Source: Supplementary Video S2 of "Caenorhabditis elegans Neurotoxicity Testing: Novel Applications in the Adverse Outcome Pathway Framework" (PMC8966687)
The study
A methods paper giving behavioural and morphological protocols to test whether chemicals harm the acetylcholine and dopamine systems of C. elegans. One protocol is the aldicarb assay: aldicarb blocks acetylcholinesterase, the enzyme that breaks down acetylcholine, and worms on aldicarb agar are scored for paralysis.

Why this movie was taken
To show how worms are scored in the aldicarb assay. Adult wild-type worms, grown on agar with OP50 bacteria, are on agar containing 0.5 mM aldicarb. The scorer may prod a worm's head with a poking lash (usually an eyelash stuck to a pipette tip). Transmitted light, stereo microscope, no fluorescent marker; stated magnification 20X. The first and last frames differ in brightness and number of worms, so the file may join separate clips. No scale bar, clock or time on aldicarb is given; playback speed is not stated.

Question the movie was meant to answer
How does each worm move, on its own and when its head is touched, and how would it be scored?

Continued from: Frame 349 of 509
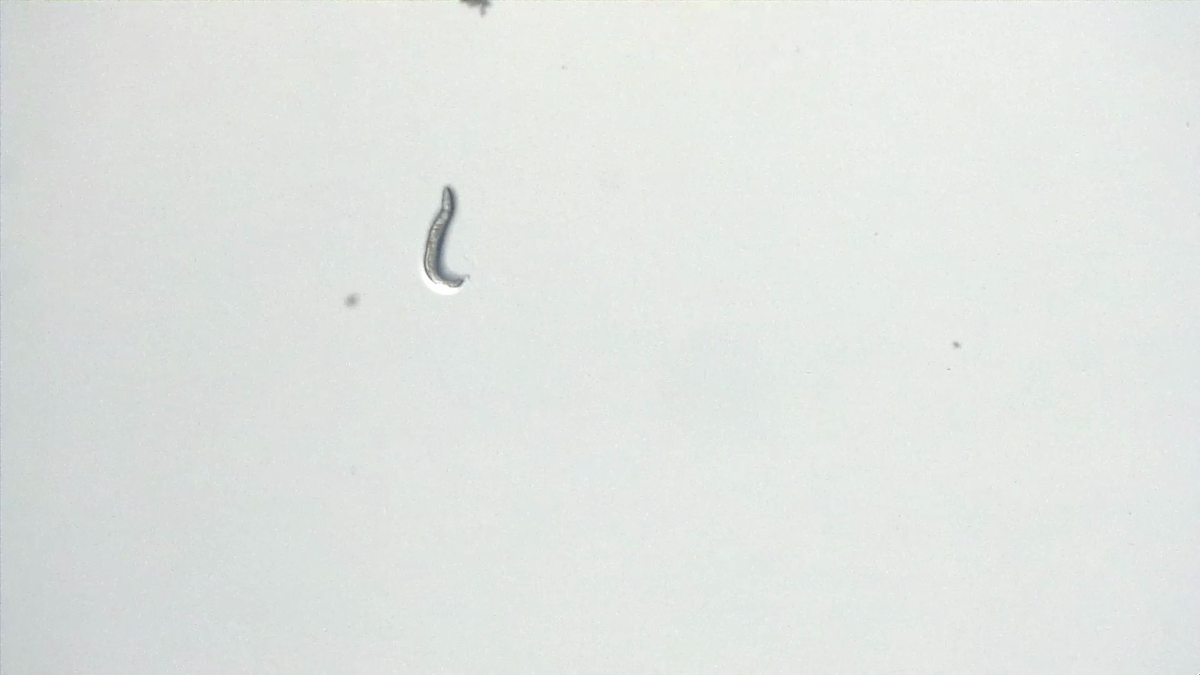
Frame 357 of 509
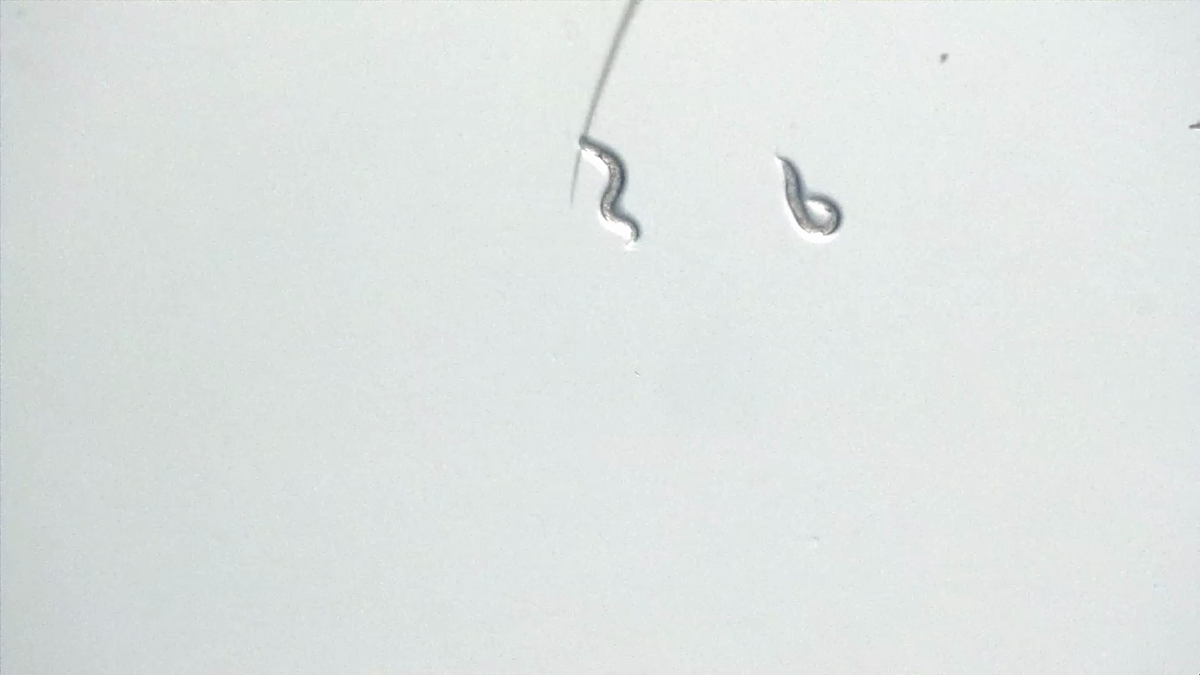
A new test has begun on two other worms, so the change in posture comes from a cut between clips, not from the last animal recovering. That animal stayed still through its final frames with no further touch: body paralysis remains probable, its small head shift unresolved.

The worm under the lash holds alternating bends, so muscle on opposite sides is shortened in successive stretches of its body. This pattern fits a crawling circuit that still alternates, but muscle could also be held in an old wave by excess acetylcholine; only movement will distinguish them. The lash crosses its blunter end, probably the head, so anterior touch neurons may be receiving their stimulus now.

Its neighbour curls one end back against its own trunk while a fine tip, probably the tail, extends freely. Strong one-sided contraction could produce this, either in a deep turn or in a sustained aldicarb-induced coil. Neither worm can be scored until its response is seen.

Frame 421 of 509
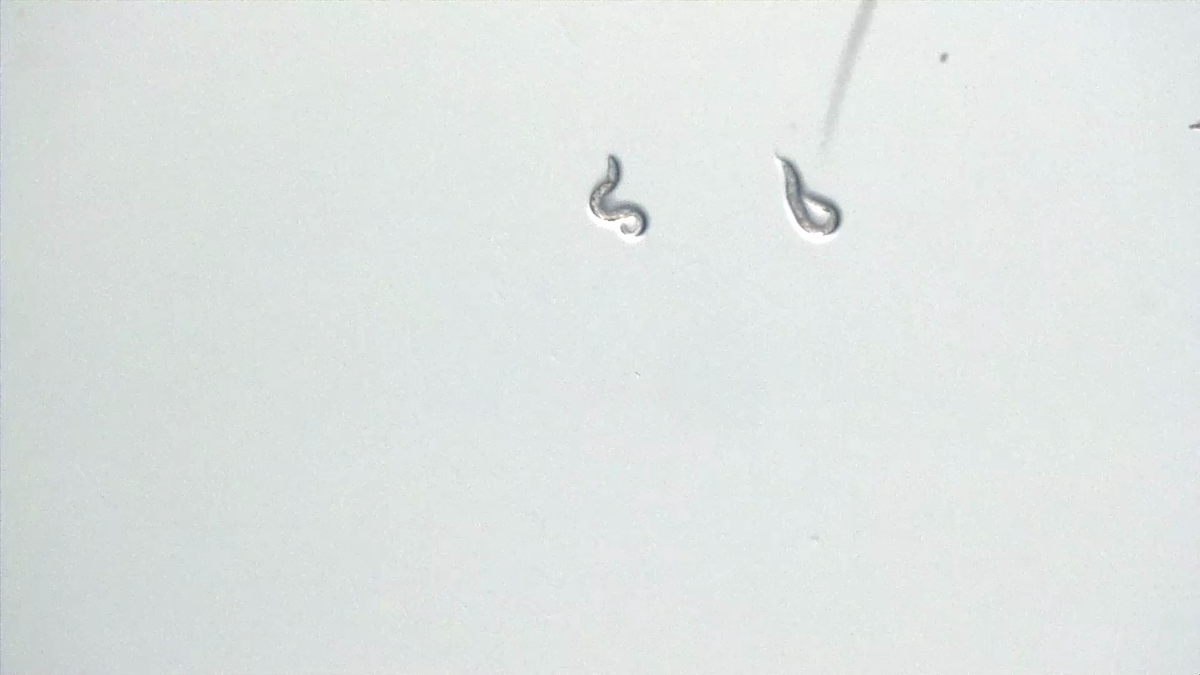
The touched worm backs away, so its touch circuit and body muscle still work. The lash strokes back and forth between head and neck while the rear body stays still. Before the lash leaves, the nose changes its bend from one side to the other, probably by its own head muscles because the hair then lies across the neck. Within a few frames of the lash lifting, the tail begins to curl and the head draws back. The bends then deepen and shift toward the head relative to the body, and the tail closes into a tight hook. A head-ward wave is expected when anterior touch neurons drive backing through command interneurons and A-type motor neurons. Because the retreat continues after the lash has gone, it is not passive dragging, and the earlier possibility of a fixed old wave is ruled out. The worm would not score as paralysed, though the retreat is short; excess acetylcholine probably slows relaxation and may explain the tail overcurling.

The untouched neighbour keeps its tail and trunk in place while its curled end slides along the trunk, stretching the loop. That is spontaneous front-end muscle activity, since nothing is touching it. The lash now hangs near it without clear contact, so its touch response remains untested.

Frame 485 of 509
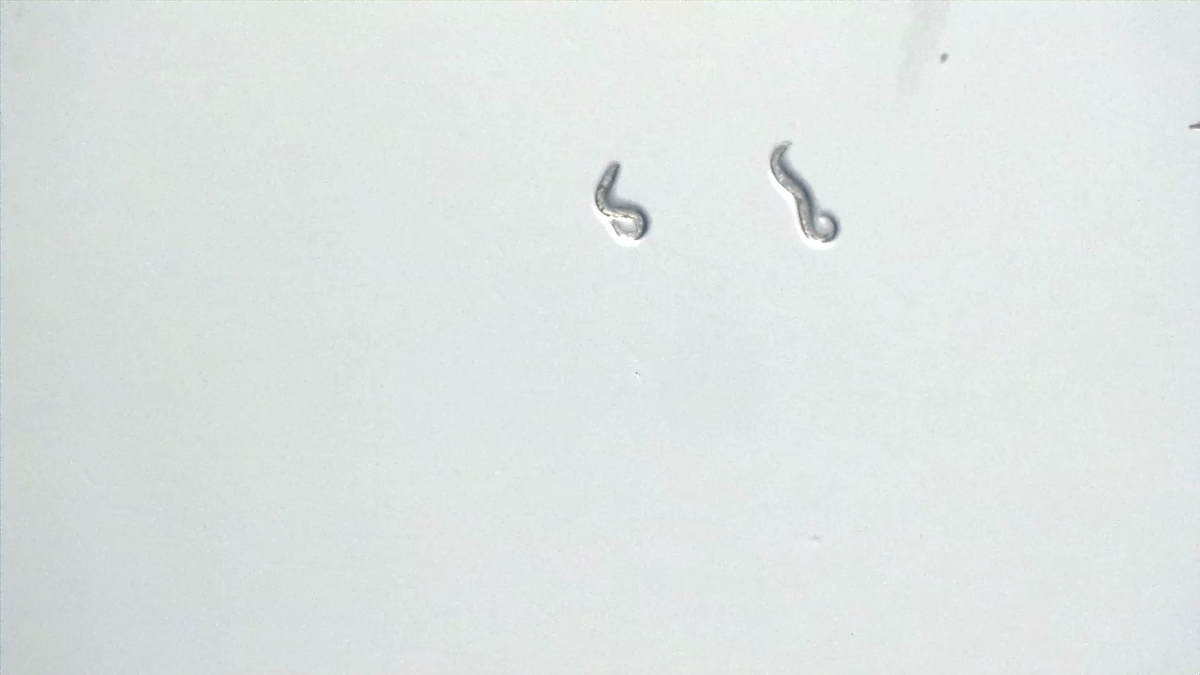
The neighbour now answers touch by backing, so its tight loop was not a permanently locked coil. Its tail and trunk stay in place while the lash approaches and rests against the outside of its curled neck, but its head tip peels slightly off the trunk, then lies back against it as the hair slides along the neck. The peeling may be active or partly caused by the hair. A few frames after the lash lifts, the tail pushes outward and bends, the midbody takes on a counter-bend, and the loop shrinks to a small head-end ring as the front is drawn back round it. Bends appearing tail-first fit A-type motor neurons driving a reversal, and the change continues after the lash clears, arguing against dragging.

Both worms here began backing within a few frames of release, after roughly 25 frames of repeated or sustained contact. In other work, touch neurons depolarise at both application and removal of pressure (PMC6692131), so release may be the effective stimulus. A slow response to the earlier touch, with muscle flooded by acetylcholine, would give the same timing.

The first-touched worm swings its head across to the other side and its tail loop widens against its trunk, but it gains little further ground, so its retreat was brief. Neither would be scored as paralysed, though both may be impaired.

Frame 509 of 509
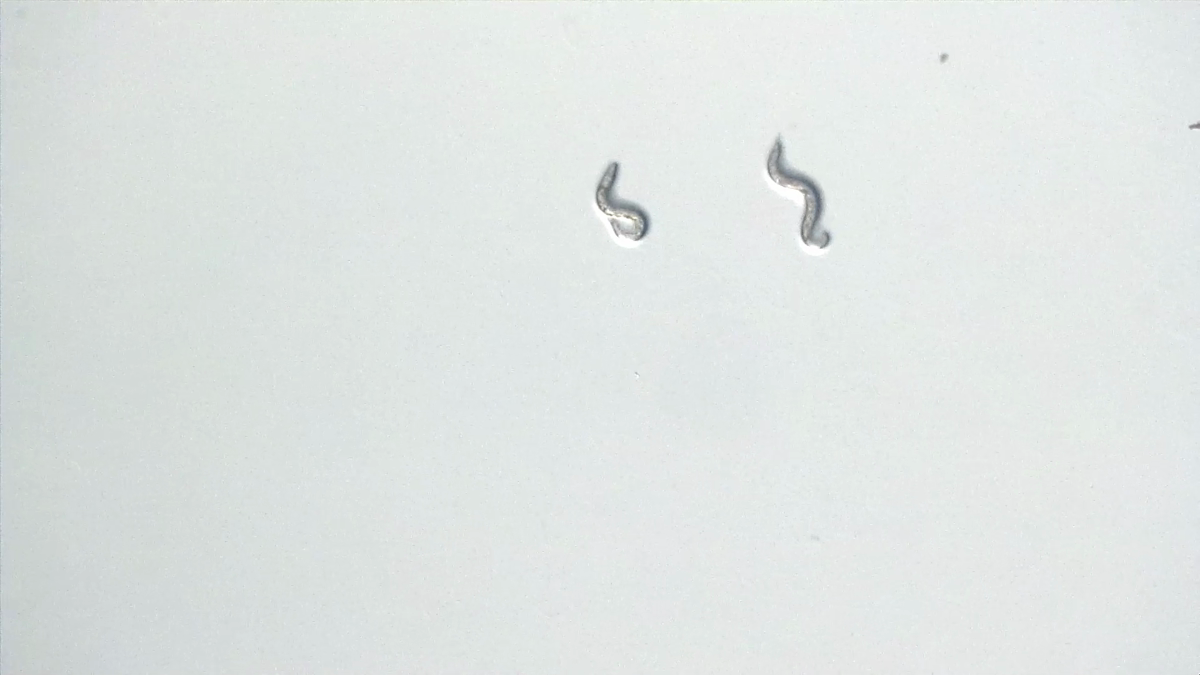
The neighbour keeps backing with the lash gone, so its reversal circuit sustains the response without continued touch. Its midbody bends deepen and shift toward the head relative to the body, the tail's hooked tip straightens outward, and the head-end hook shrinks as the front is drawn back round it. Muscle on opposite sides is therefore still alternating, which fits continued A-type motor neuron drive. The tail gains little ground, because much of the length leaving the hook goes into deeper bends. Residual tension from accumulated acetylcholine may be slowing the retreat, but a weak reversal command could do the same.

The first-touched worm stays stalled with its tail loop closed, which does not undo its earlier reversal. Both worms would score as moving, unlike the probably paralysed animal in the second clip. Without exposure times, these differences cannot be read as stages of one worm's paralysis.

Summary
Cholinergic motor neurons drive the alternating bends of crawling, and acetylcholinesterase lets each muscle relax before the next bend. With aldicarb blocking that enzyme, acetylcholine should accumulate and hold muscle contracted. The movie joins three clips, so times are frame numbers and the worms are not stages of one animal.

In the first clip (frames 1 to about 135), an untouched worm swings and hooks its presumed head. One bend reaches the neck, but no wave carries the worm forward. In the second (143 to about 349), a different worm holds a single body bend through repeated lash contacts. Its head is left leaning aside in two steps, near 237 and 312 to 318, both during contact and probably passive, but it never backs.

In the third (357 to 509), two worms back after anterior touch, the first from about 385 and its neighbour from about 468. Their bends deepen and shift headward relative to the body, so touch circuit, motor neurons and muscle still work together. The first soon stalls; the neighbour is still reversing at the end.

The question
The movie answers this partly. The first worm moves its head spontaneously but does not crawl (frames 1, 65, 129 and 135); it would not score as paralysed, although its head-touch response was never tested. The second shows no spontaneous movement and does not back after prods (161, 227, 291, 349); it would probably score as paralysed. Its head shifts make a strict score slightly less secure, although their confinement to moments of contact favours passive pushing, and death is not excluded. Both worms in the third clip move after touch (357 to 421; 421 to 509) and would score as not paralysed. Exposure times, scoring criteria and an untreated control are missing.

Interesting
First, the first worm's head bends while its trunk barely changes. Head muscle, with its nerve-ring input, may resist aldicarb longer than body muscle. Confidence is low, because a pausing worm also moves its head. Calcium imaging of head and body muscle through exposure, with untreated controls, would test this.

Second, both responders began backing only within a few frames of lash release, after roughly 25 frames of contact, although their heads moved earlier: the first worm's nose reversed its bend under the lash, and the neighbour's curled front slid along its trunk before any touch. Touch neurons may be responding to removal of pressure, or contracted muscle may respond late. The timing is fairly clear, but with two worms and similar contact lengths the cause is uncertain. Varying how long a calibrated probe presses, while imaging touch neurons and muscle, would separate these.

Third, the first-touched worm's tail curls into a loop during its reversal and stays closed as it stalls. Poor muscle relaxation could cause this, perhaps with GABA inhibition failing to offset excess acetylcholine. The loop is clear, the mechanism a guess. Comparing reversals with and without aldicarb, in wild-type and GABA-deficient worms, would test it.

